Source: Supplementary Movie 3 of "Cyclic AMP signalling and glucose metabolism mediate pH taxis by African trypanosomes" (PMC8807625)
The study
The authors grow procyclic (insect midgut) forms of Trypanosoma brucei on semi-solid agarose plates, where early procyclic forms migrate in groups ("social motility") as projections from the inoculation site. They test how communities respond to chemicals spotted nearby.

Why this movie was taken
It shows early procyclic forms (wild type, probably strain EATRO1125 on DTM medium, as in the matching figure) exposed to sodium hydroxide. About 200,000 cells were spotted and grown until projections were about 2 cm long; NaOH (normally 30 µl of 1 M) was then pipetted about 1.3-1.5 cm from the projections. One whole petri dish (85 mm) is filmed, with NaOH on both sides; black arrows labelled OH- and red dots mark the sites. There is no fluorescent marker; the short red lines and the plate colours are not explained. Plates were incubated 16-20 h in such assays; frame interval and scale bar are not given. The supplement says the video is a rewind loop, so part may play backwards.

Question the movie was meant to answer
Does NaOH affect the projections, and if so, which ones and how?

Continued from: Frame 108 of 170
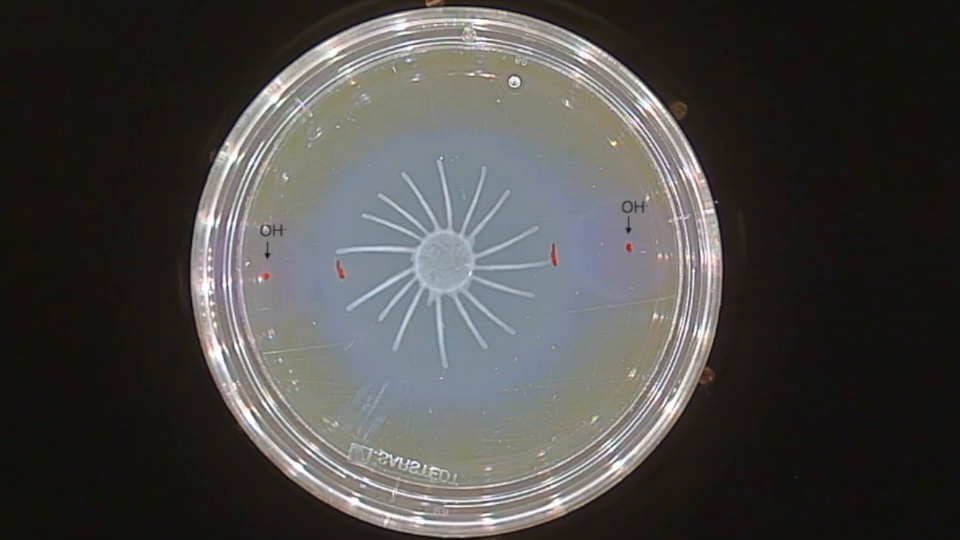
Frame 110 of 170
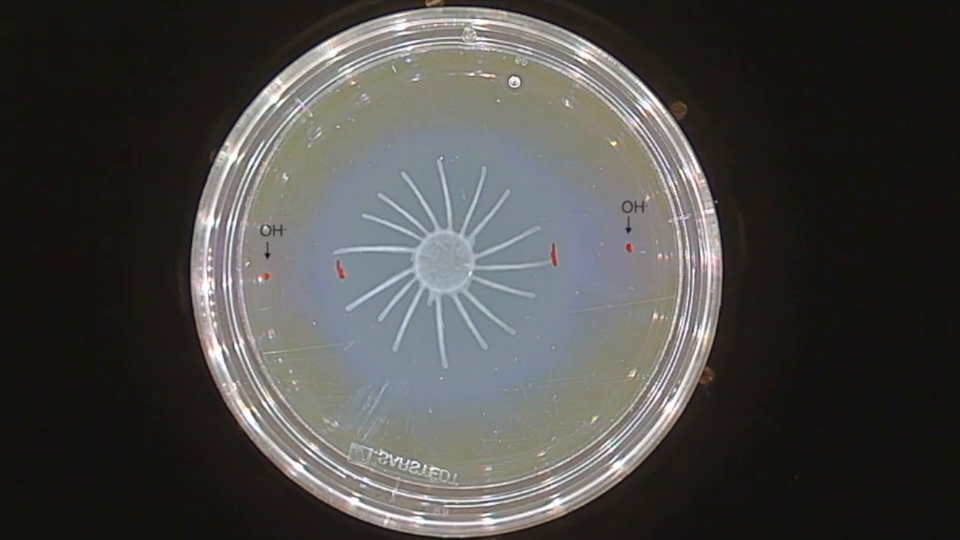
The trypanosome columns facing the alkali are now advancing clearly on both sides, as the NaOH zones lose their last distinct outline. The long column near the shorter mark has moved outward by roughly 0.4 mm, judged from the dish width. Those flanking the longer mark gain about 0.1-0.3 mm, while columns perpendicular to the two sites gain less than 0.1 mm. No tip turns yet, so the leading cells seem to push farther along their existing headings before the column bends.

Beside the longer mark, the round rim dissolves until the zone grades smoothly into the halo around the community. This fits continued diffusion and neutralisation by the medium's buffer and probably by excreted acids. The nearest tips are probably meeting a shallow rise in pH rather than concentrated alkali, which could bias their net swimming outward. The order matches frames 5-8, as expected from a replay, so it adds detail about timing but no independent support for attraction.

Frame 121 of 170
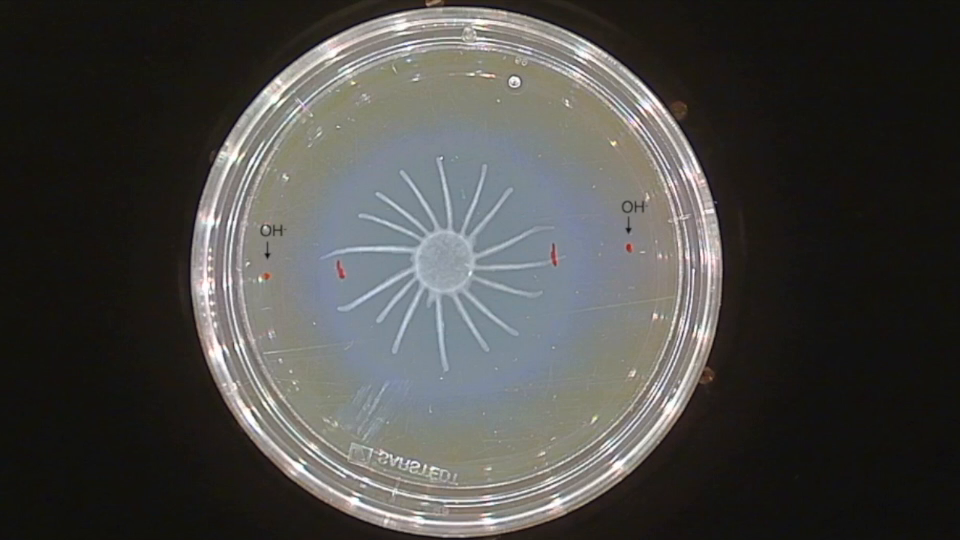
The trypanosome columns facing the NaOH move from simply advancing to steering. The leading column on each side gains roughly 2 mm, judged from the dish width, and its newest end curves toward the nearer site. The column at the longer mark emerges beyond it as a faint thread. The columns just below the leaders gain about 1.2 mm and hook the same way. Columns perpendicular to the sites add about 0.3-0.5 mm and keep their courses.

Advance is fairly steady, and the bend above the longer mark becomes visible by about frames 114-115, once a thin new end has formed. Established segments stay in place, so the turn is made at the front, where a few leading cells probably bias their swimming up the pH gradient and followers reinforce the track. The tint beside the longer mark fades further, leaving the halo rounder, yet the tips keep turning. A gradient too weak to see probably still guides them. This closely repeats frames 8-21, so it refines the sequence without adding independent evidence.

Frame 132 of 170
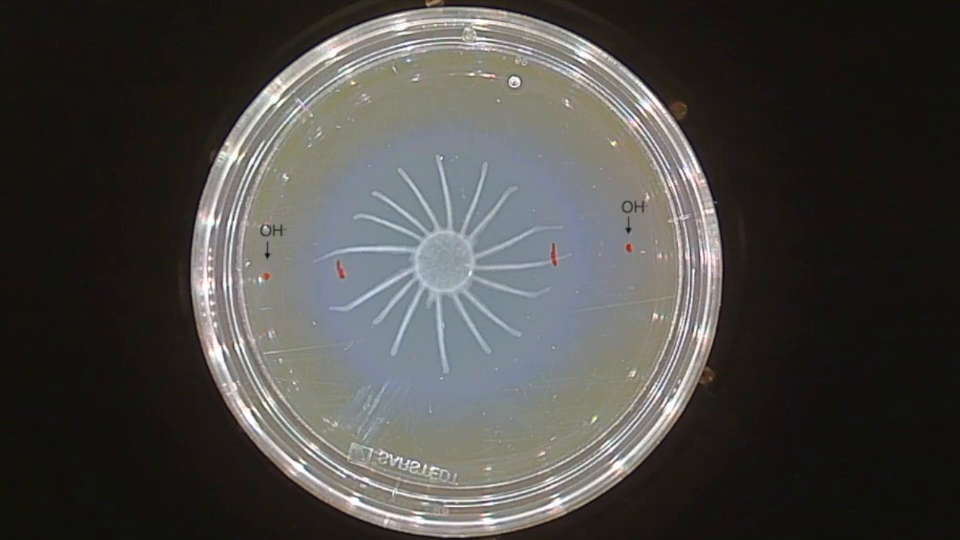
The alkaline cue is now steering trypanosome columns beyond the ones that responded first. The leading columns on both sides gain about 1.5 mm, judged from the dish width, and extend along the curves they had begun. The columns just below them gain nearly as much (1.2-1.5 mm), with new ends that bend more clearly toward the nearer NaOH site. The thin end of the column crossing the longer mark lengthens beyond it. The next columns round gain about 0.5-0.8 mm and start to hook, while those perpendicular to both sites add only about 0.3 mm.

This ranking fits a pH gradient that is spreading and flattening, so tips farther off axis are recruited later or more weakly. Their older segments keep their radial course, again placing the steering in the cells at the front. The newest ends remain faint, probably because few cells lead. Neighbouring tips draw closer without fusing, and none stalls. As a replay, this refines the order of recruitment but not the evidence for attraction.

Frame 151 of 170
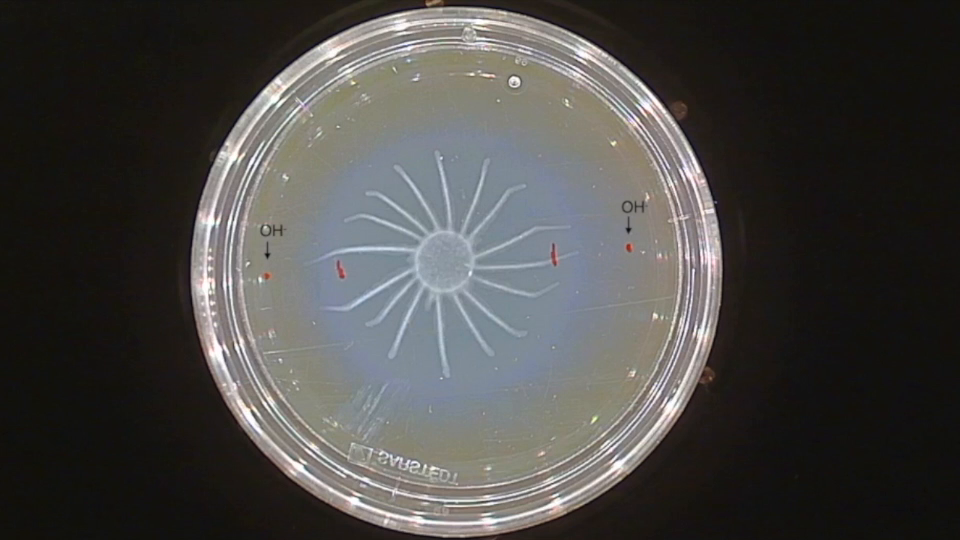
The trypanosome columns flanking the NaOH axis now advance at least as fast as the ones that led, so attraction is spreading around the community while the front-runners slow. The leading tips gain only about 1.2 mm, judged from the dish width, against roughly 1.5 mm over the shorter previous stretch. Their neighbours gain about 1-1.6 mm, and several off-axis columns now end in clear hooks toward the nearer site. Columns perpendicular to both sites add about 0.6 mm and stay nearly straight.

Many hooked ends run almost parallel to the line joining the two sites instead of converging on a point. The leading cells are probably balancing a broad, shallow pH gradient against avoidance of neighbouring columns. The leaders' slowing fits that flattening gradient, but too few cells at their thin ends or mild alkaline stress could also contribute. No tip stops or turns back. This repeats the first pass's later phase and adds no independent evidence.

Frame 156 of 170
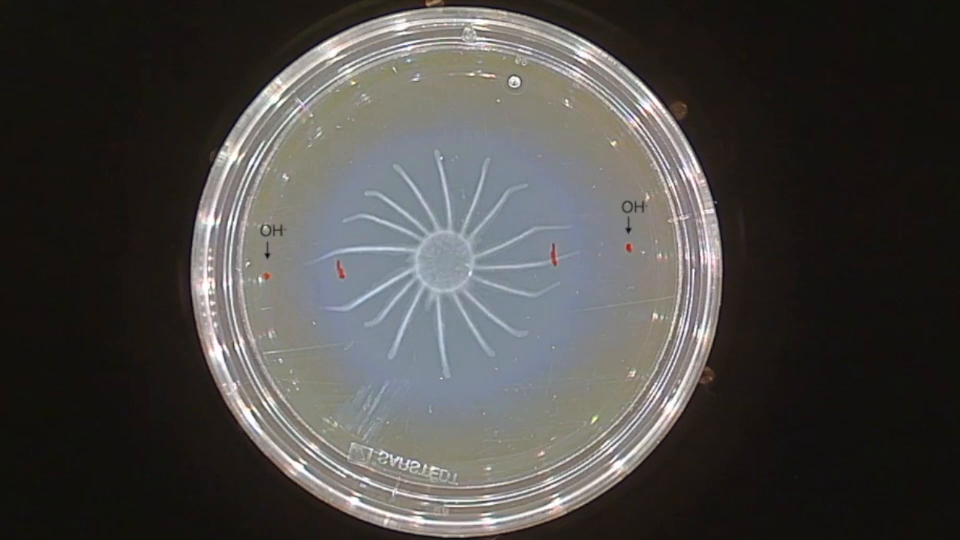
The trypanosome columns are still creeping toward the alkali, but only slightly over this short stretch. Tips on both NaOH-facing sides gain roughly 0.2-0.3 mm, judged from the dish width, with the hooked neighbours moving at least as far as the leaders. Columns perpendicular to the sites gain nearly as much, about 0.15-0.2 mm. Per frame, the leaders and hooked columns have slowed a little further, while the perpendicular columns keep their pace, so the advantage of facing alkali is shrinking.

The newest ends continue along headings already taken, without sharper turns, which suggests that leading cells are holding course in a shallow residual pH gradient. The halo around the community does not visibly change, so the plate's tint gives no measure of that gradient. Neighbouring tips remain separate and none retreats, so the late response still looks like attraction combined with mutual avoidance rather than alkaline injury. The rewind has not visibly begun, and this remains a replay.

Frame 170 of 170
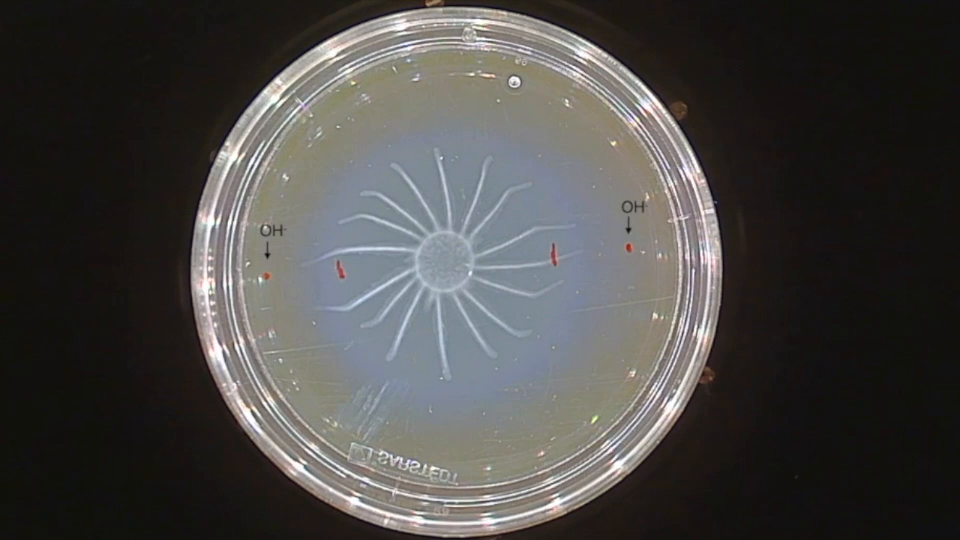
The trypanosome columns are still advancing toward the alkali when the movie ends, and no rewind interrupts this stretch. Leading tips and hooked flanking columns on both sides gain about 0.5-0.7 mm, judged from the dish width. Columns perpendicular to the two sites gain about 0.3 mm. The off-axis ends extend mainly along curves already taken, so their front cells are probably holding course in a broad, shallow residual pH gradient. Neighbouring tips still do not fuse, and none stalls or retreats.

The columns end within about 0.2 mm of the farthest advance seen near frame 89. The replay has covered almost the whole response in fewer frames than the first pass, so its last frame is essentially the same endpoint, and frame counts in the two passes cannot be compared as speeds.

Taken together, the plate shows columns facing NaOH lengthening most, and those off axis bending toward the nearer site. This supports attraction over repulsion or killing at the alkali levels the tips met. It does not identify the sensor, or separate rising pH itself from neutralisation of the community's own acid, and it remains one plate without a visible mock-spotted control.

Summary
Early procyclic trypanosomes migrate over agarose as columns of swimming cells, renewed by division. Procyclic cells are known to excrete acids (PMC3868518), so the community probably sits in its own pH gradient, which added hydroxide would reshape.

At frame 1 the columns are radial and nearly straight. The alkali zones fade progressively from the first frames, as diffusion and neutralisation predict, while the columns facing NaOH begin to lengthen by frames 5-8. By frame 21 their tips curve toward the alkali. The leaders move fastest at about frames 8-21 and slow from then on, while off-axis columns hook and reach their best pace later (frames 32-54). The farthest advance is near frame 89.

The general shortening at frames 90-105 is rewind, not retreat. Frames 105-170 replay the response somewhat faster, again showing advance (by about frame 110), turning (about 114-121) and wider recruitment (132-151), and end at essentially the same endpoint.

Between frames 1 and 170 the leading columns gain roughly 6 mm, against about 1.5-2 mm for those perpendicular to the NaOH axis. Real times are unknown.

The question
Yes: NaOH affects the projections, and the response is attraction. Columns facing either site lengthen most, and flanking columns bend toward the nearer site. Perpendicular columns grow modestly and stay nearly straight, and no tip clearly retreats or stalls. Frames 1, 21, 43 and 79 show this, and frame 170 shows it again in replay.

The movie answers the which-and-how part clearly for this plate: response falls off with distance and angle from the NaOH. It answers the cause only partly. There is no mock-spotted or NaCl control and no measured pH. The companion HCl movie helps: there the columns flanking the spotted sites bend away and those facing them do not advance, so spotting a solution does not by itself attract. Rising pH, neutralised acid and sodium remain unseparated.

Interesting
1. New segments curve while older ones stay put, and the leading ends look thin and faint (frames 21, 43, 170). A few front cells may steer while followers keep to the track. The tip-only bending is clear; the cell-level cause is a guess. When columns were attracted to bacteria, sparse fluorescent cells tracked at the tips moved in a more constrained way (PMC7426175); the same test at tips and shafts here would show who steers.

2. Bent neighbours approach without fusing, and many ends run almost parallel instead of converging on the source (frames 151-170). Attraction may add to mutual avoidance without abolishing it. Confidence is moderate, since a broad gradient could also give parallel paths. Varying NaOH dose and column spacing, with pH mapping, would separate these.

3. The leaders keep their course but slow after the alkali zones have visually vanished (frames 21-79), whereas columns nearing growing bacteria speed up (PMC7426175). A single alkali dose that flattens with time would explain the difference, but cells could also persist in a heading once set, or run short at the thin ends. The timing is clear; the cause is uncertain. Spotting buffer mid-response, or renewing or moving the alkaline source, while measuring pH with microelectrodes would distinguish them.

